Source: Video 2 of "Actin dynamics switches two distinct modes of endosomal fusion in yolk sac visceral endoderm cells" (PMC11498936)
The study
The authors place whole, live embryonic day 8.5 mouse embryos (ICR strain) on a glass-bottom dish and use confocal microscopy to film the unusually large endocytic vesicles of the visceral endoderm, the outer cell layer of the yolk sac. They ask how these vesicles behave and what controls that behaviour.

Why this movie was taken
It is part of the basic description of untreated cells. Embryos were given a 5 min pulse of Alexa Fluor 488-transferrin (green), a fluorescent cargo taken up by endocytosis, so green shows the contents of vesicles that received it; membranes and actin are not labelled. Filming began about 15 min after labelling. The plane is the one where late endosomes are most abundant, about 1-6 µm below the apical surface; lysosomes lie deeper. Single panel, one focal plane. The methods give 40 images at 5 or 10 s intervals, at room temperature; which interval was used here is not stated and no clock is printed. Scale bar 10 µm. The white vertical line at the left is not explained.

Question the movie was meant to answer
What happens over several minutes to the position, size, shape and brightness of individual labelled vesicles at this time after uptake?

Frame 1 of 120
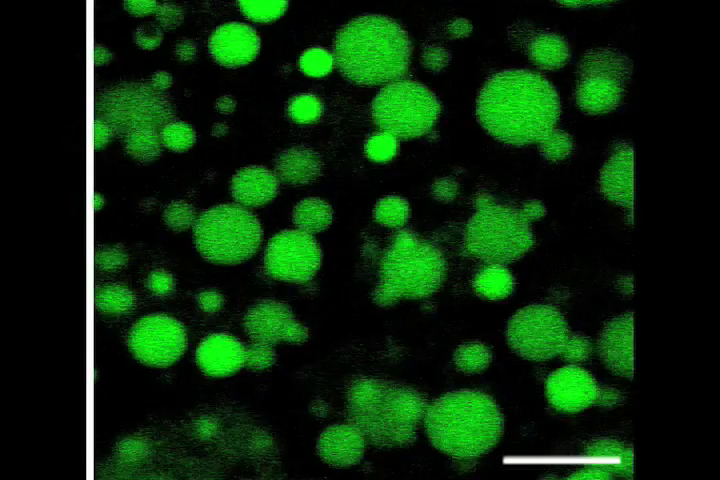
The visceral endoderm is the absorptive epithelium that feeds the embryo before the placenta takes over: its apical surface takes up maternal proteins, and endosomes pass them inward to lysosomes for digestion. In other work, receptors such as megalin and cubilin capture many of these proteins, transferrin included. The five-minute transferrin pulse has marked one cohort of cargo, so the movie can test whether its vesicles stay separate or merge, and whether they keep their shape and content.

About 15 minutes after labelling, cargo already occupies a crowded population of mostly round compartments, from roughly 1 to 7 µm across, at the depth where late endosomes predominate. Transferrin fills most of them evenly rather than lining the rim, which suggests that much of it is free in the lumen. Several of the brightest vesicles are small or medium-sized, while many large ones are dimmer, as expected if cargo is diluted in a bigger volume, though unequal loading or depth could also explain this.

Many vesicles touch, and some large ones carry smaller lobes, as in the dim cluster in the close-up. These could be docked neighbours, fusions under way or vesicles overlapping in depth; a single frame cannot distinguish them. Roundness suggests membranes under tension, while the lobed outlines are the ones to watch for relaxation.

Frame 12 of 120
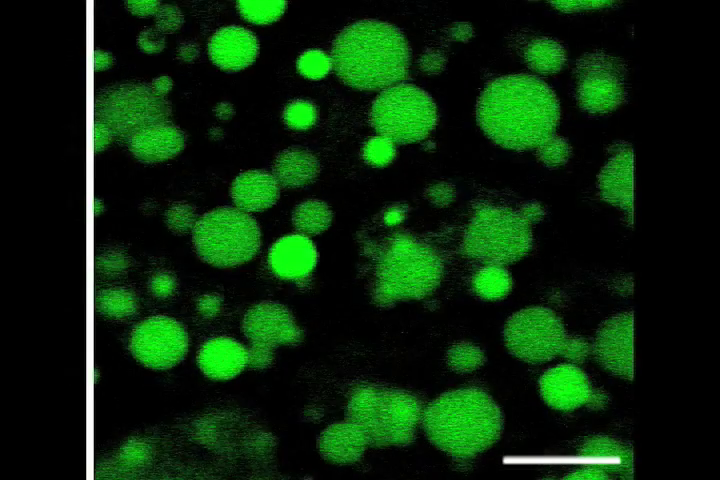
The endosomes are doing two opposite things: merging with neighbours and shrinking individually. Beside the large dim vesicle at the left edge, two separate vesicles become first a lobed body and then a single smooth oval. Its even, intermediate brightness suggests their contents have mixed, so this is probably homotypic fusion, with membrane tension now pulling the joined outline toward a sphere.

Elsewhere, an endosome in the central-left cluster contracts from about 4.7 to 4.1 µm and becomes much brighter. This fits water leaving the lumen while transferrin stays behind, probably as ions are exported and water follows. Focus drift alone would not readily produce both changes. A second, above the central lobed vesicle, falls from about 3 to 1.7 µm, brightening at first and later dimming slightly, so loss of cargo or movement out of the plane may also contribute. Shrinkage must leave surplus membrane, perhaps removed as unseen tubules.

Most touching neighbours remain separate, so contact alone does not guarantee prompt fusion.

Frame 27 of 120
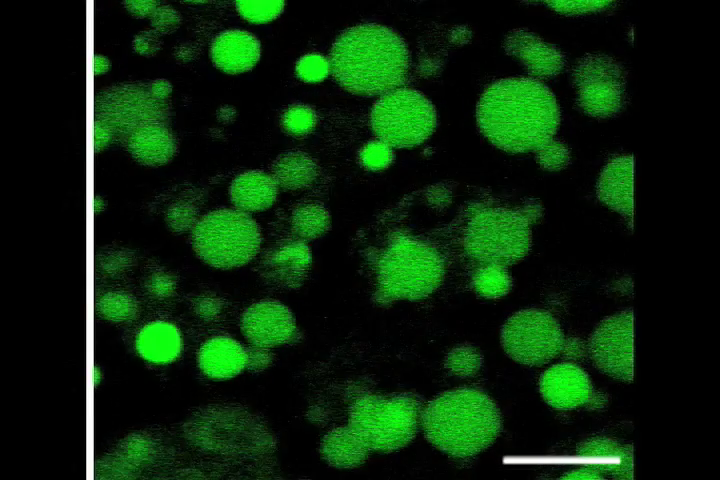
Shrinkage now appears to be a stage some endosomes pass through, and it can end abruptly. The bright endosome in the central-left cluster keeps contracting, from about 4.1 to 3.4 µm. At first its estimated transferrin content stays constant, as water loss predicts; by frame 24 the content has roughly halved, so cargo is probably leaving before the compact form suddenly collapses into a bright remnant within a wider, dim patch. It has probably fused with a dim or unlabelled compartment, perhaps a lysosome. Rupture or sinking out of the plane remains possible, since membranes are unseen. The shrunken endosome above the central lobed vesicle also disappears early, perhaps by a similar route.

Another endosome, at lower left, contracts from about 4.8 to 3.7 µm and brightens while most of its content remains. Losing about half its volume supports water loss in individual endosomes rather than focus drift.

Fusion continues too. Early in the interval the lobed body in the lower-central cluster becomes fuller, brighter and more even, probably as its lobes join. The fused oval at the left edge rounds up under membrane tension, and a lobed endosome beside the lower-left pair smooths.

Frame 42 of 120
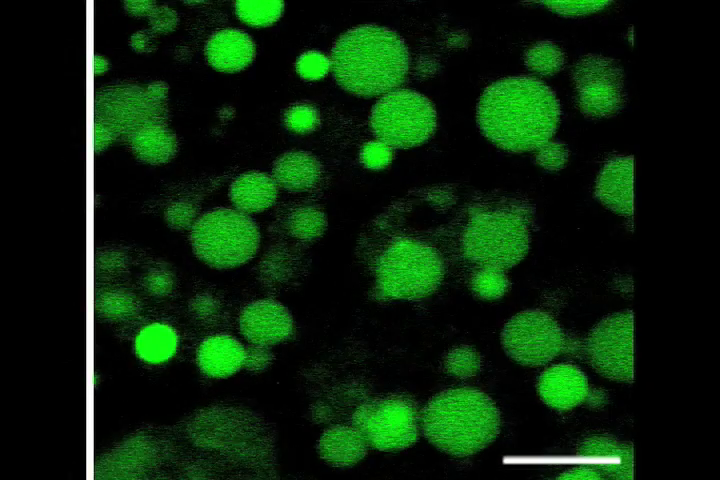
The shrunken endosome in the central-left cluster finishes emptying: its bright remnant is lost abruptly early in this interval, leaving a faint, nearly even patch about 4 µm wide that persists. This supports fusion, with the last undispersed transferrin diluting into a larger acceptor. Lysosomes lie deeper, so most of that acceptor may be below the plane; leakage into the cytosol should have dispersed without a lasting patch. A similar transfer is possible at the lower-left corner, where a small brighter vesicle blends into the large dim compartment.

The lower-central endosome now becomes more compact, from about 4.5 to 4.1 µm, with a brighter core, while a faint patch begins to rise beside it: condensation, perhaps with some early transfer. The bright lower-left endosome narrows only from about 3.7 to 3.5 µm, so its rapid water loss has slowed.

The two-lobed endosome near the large upper-right vesicle gradually becomes one sphere about 3.2 µm wide, through fusion and rounding or because one lobe left the plane. The central lobed endosome smooths as its upper bulge recedes. Most large endosomes barely change, so these events remain individually timed.

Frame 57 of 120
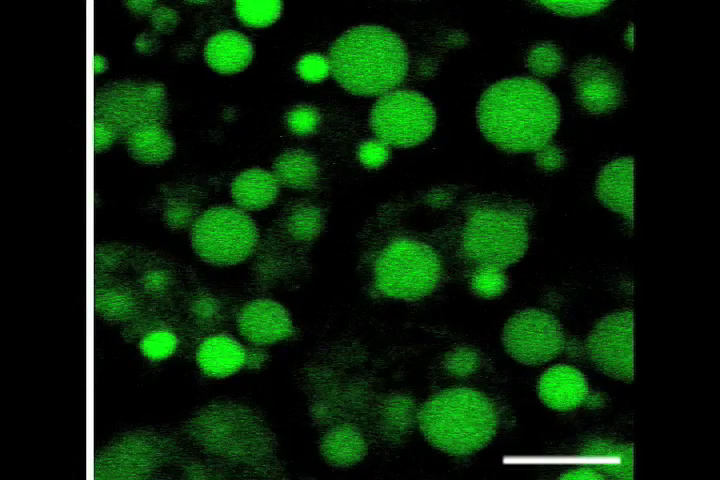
Two endosomes now appear to be passing cargo into large, dim compartments. The bright endosome in the lower-central cluster first shrinks to about 3.6 µm and then, within about three images in the second half, loses its compact signal, leaving a faint remnant about 3 µm wide. The patch beside it brightens and spreads through the whole interval, so transfer probably begins before the collapse. The large touching endosome barely changes, which argues against bleaching or general focus drift. Transferrin is probably draining through a restricted opening into a larger acceptor, possibly a lysosome, though sinking out of the plane could contribute.

The bright lower-left endosome shrinks again, from about 3.5 to 2.8 µm, and becomes slightly oval as faint haze appears around it. Its core stays near saturation, but its margin grows softer and its estimated transferrin content falls to less than half. Unlike the earlier contraction, which mostly retained cargo, this one probably includes emptying into an acceptor; higher pressure in a smaller, more curved vesicle could help push contents out.

The central endosome smooths slightly; most others keep their size and place.

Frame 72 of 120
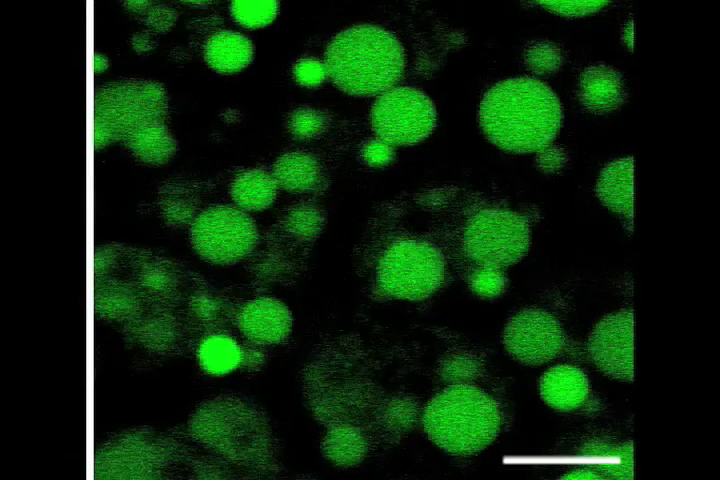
The bright lower-left endosome now completes the sequence of shrinking and then losing its compact form. Its transferrin signal drops sharply early in the interval, to a weak remnant, and spreads into a faint, fairly even patch about 4 µm wide. As with the central-left endosome, this fits fusion with a larger, dimmer acceptor, probably a lysosome, and dilution of concentrated cargo. The lasting, bounded patch makes leakage into cytosol less likely, though neither acceptor identity nor pore can be seen.

Fusion also continues at upper right, where a dim and a brighter lobe that had overlapped since the start become one rounder, brighter body within about two images. Summed signal is roughly kept, as mixing of contents predicts, although movement in depth could look similar. All vesicles step up by nearly 10% at the same moment, an imaging change that does not explain the altered outline.

The bright neighbour of the emptied endosome begins to condense only at the end, from about 3.9 to 3.6 µm, losing roughly a fifth of its volume while brightening. Touching endosomes hold their size. The receiving patch in the lower-central cluster becomes smoother, and the adjacent lower-left endosome rounds up.

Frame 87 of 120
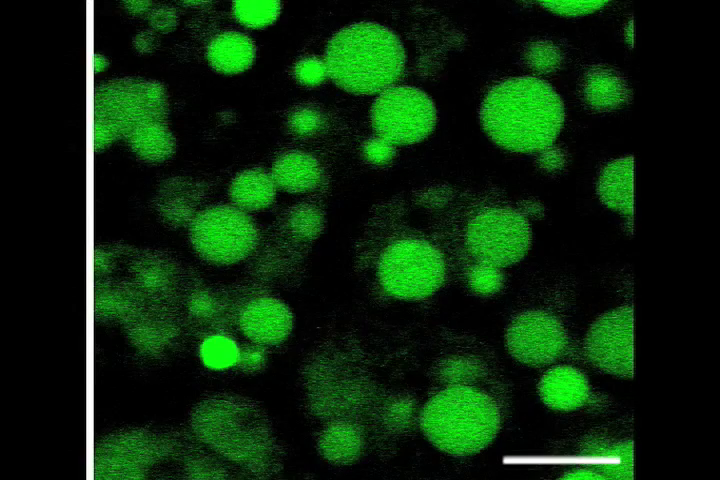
The bright lower-left endosome keeps condensing, mainly in the first half of the interval, and then nearly stops. It goes from about 3.6 to 3.1 µm and stays round, losing about a third of its volume while its estimated transferrin content is largely kept. Continued water loss is the simplest reading, since the touching endosome holds its size. It remains compact and sharply bounded, so it has not visibly reached the release stage seen in the earlier shrinking endosomes. A brightening of the whole field in the last image is shared by all vesicles and is not condensation.

A small spot of concentrated transferrin appears early in the dim compartment beside it, persists and briefly elongates. It could be a tubule or fragment carrying away surplus membrane, cargo entering that compartment, or a small endosome moving into the plane; without a membrane label, its connection to the shrinking vesicle is unproven.

The central endosome's lower corner recedes slightly, consistent with tension rounding a former lobe. Most other large endosomes keep their size and neighbours, showing that docked vesicles can stay separate for long periods and that condensation is not synchronized.

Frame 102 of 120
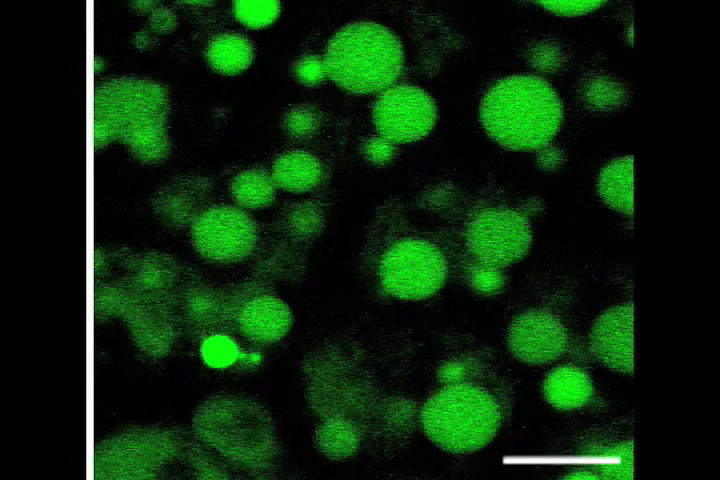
The bright lower-left endosome has almost stopped condensing: it narrows only from about 3.1 to 3.0 µm, its transferrin stays near saturation and its estimated content is kept. The small spot beside it now looks more like part of a membrane extension. A thin bridge with a second bead joins the two early in the interval and persists to the end, while the dim material around the spot fades. This strengthens the idea that a cargo-filled tubule is carrying off surplus membrane left by volume loss. Beading could precede scission, but no break is visible, and small docked vesicles could look similar without a membrane label.

At the left edge, the lower lobe and the large dim compartment reach the same brightness by about frame 93, though a bulge remains. The lobe has been fading and the compartment rising since about frame 45, so their contents have probably mixed slowly, over roughly 80 or 160 s, through a restricted connection. That is far slower than the earlier merger beside them, which took one or two images.

The diffuse vesicle above the large lower-central endosome becomes a smaller, more compact spot, through condensation or movement in depth. Most large endosomes hold steady.

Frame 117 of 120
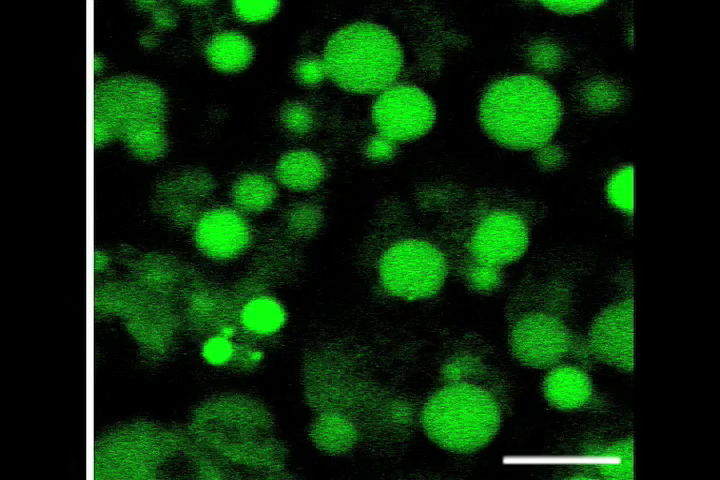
Condensation now starts in several endosomes within a short time. The right-edge endosome brightens first, by frame 105. The companion of the bright lower-left endosome follows abruptly one image later, shrinking from about 4.5 to 3.8 µm and losing roughly 40% of its volume. The largest in the central-left cluster (about 5.2 to 4.5 µm) and the lobed one near the centre (5.5 to 5.0 µm) follow late. In the three that lie wholly in view, estimated transferrin content falls by only about a tenth, which fits water loss around retained cargo. The staggered starts and steady size of other large endosomes favour individual switching, although a shared influence cannot be excluded.

The older bright endosome shrinks again, from about 3.0 to 2.6 µm, but its content falls by more than half, so cargo is probably now leaving it; sinking out of the plane is an alternative. The change begins as its bridge to the beaded spot disappears, leaving the spot separate, and a second bead emerges on its upper side, toward the condensing companion. Tubules may be pinching off membrane and some cargo, but such small beads probably hold too little to explain the loss. Scission remains an inference, because a thinned or out-of-plane neck would look the same.

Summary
Visceral endoderm concentrates maternal protein in large endosomes and probably delivers it to lysosomes. The 120 frames hold 40 distinct images, so the movie spans about 3.3 or 6.5 min, depending on the interval.

Two endosomes beside the left-edge vesicle merge within one or two images by frame 12, and lobed outlines become round, notably the central one by frame 57 (about 1.6 or 3.2 min), as membrane tension would produce. Individual endosomes condense at different times: they shrink and brighten while their estimated transferrin content changes little, probably because water leaves. The first lower-left endosome contracts from about 4.8 to 2.8 µm by frame 57, losing roughly 80% of its volume. It keeps most of its cargo at first, then loses it, and a lasting dim patch replaces it by frame 72. Central-left and lower-central endosomes do much the same around frames 18-30 and 42-57. This fits emptying into larger acceptors, probably lysosomes.

Several more endosomes condense by frame 117 (about 3.3 or 6.5 min). Many large endosomes stay nearly unchanged throughout.

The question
Position changes little, whereas size, shape and brightness change in some vesicles and not others. Endosomes merge and round up (frames 1-12, 12-27 and probably 57-72), condense and brighten (frames 1-27, 69-87 and 102-117), or lose their compact form into broad dim patches (frames 24-42 and 48-72). At the left edge, a lobe and a large compartment equalize slowly between about frames 45 and 93. Large endosomes in the upper half keep their size within a few percent, so bleaching or drift is not the main cause. Shared brightness steps near frames 63 and 87 are imaging changes. Several small upper endosomes fade, so some movement in depth or cargo loss is likely.

The movie answers the descriptive question clearly, but the mechanism only partly. With one plane, saturated bright vesicles and no membrane or lysosome marker, fusion, transfer and movement in depth cannot be fully separated. The uncertain frame interval prevents exact rates.

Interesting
1. Condensation with cargo retained precedes cargo loss in two well-followed endosomes, and a third seems to start losing cargo by frame 117. In the study's recording five minutes after uptake, endosomes fuse but none visibly condenses this way. Water loss might prepare them for lysosomal fusion; alternatively, in earlier embryos, visceral endoderm lysosomes engulf endosomes whole (PMC8171381). I am confident of the order, not of cause. Film endosome and lysosome membranes in three dimensions, and block ion channels, which drive macropinosome shrinkage in macrophages (PMC9203271).

2. The second lower-left endosome gains beads as it shrinks, and the bridge to one bead disappears around frame 108, as its content starts to fall. In macrophages, osmotic shrinkage promotes budding through tubules (PMC9203271). My confidence that tubules remove surplus membrane here is moderate, because docked vesicles could look similar. Label membrane, actin and sorting proteins such as retromer, then inhibit tubulation.

3. Three neighbouring lower-left endosomes condense in turn (by frames 27, 87 and 117), beside a growing dim patch. They may share a cell or a local signal, or this may be coincidence; my confidence is low. Mark cell borders, map onset times across many embryos, and compare them with randomized positions.

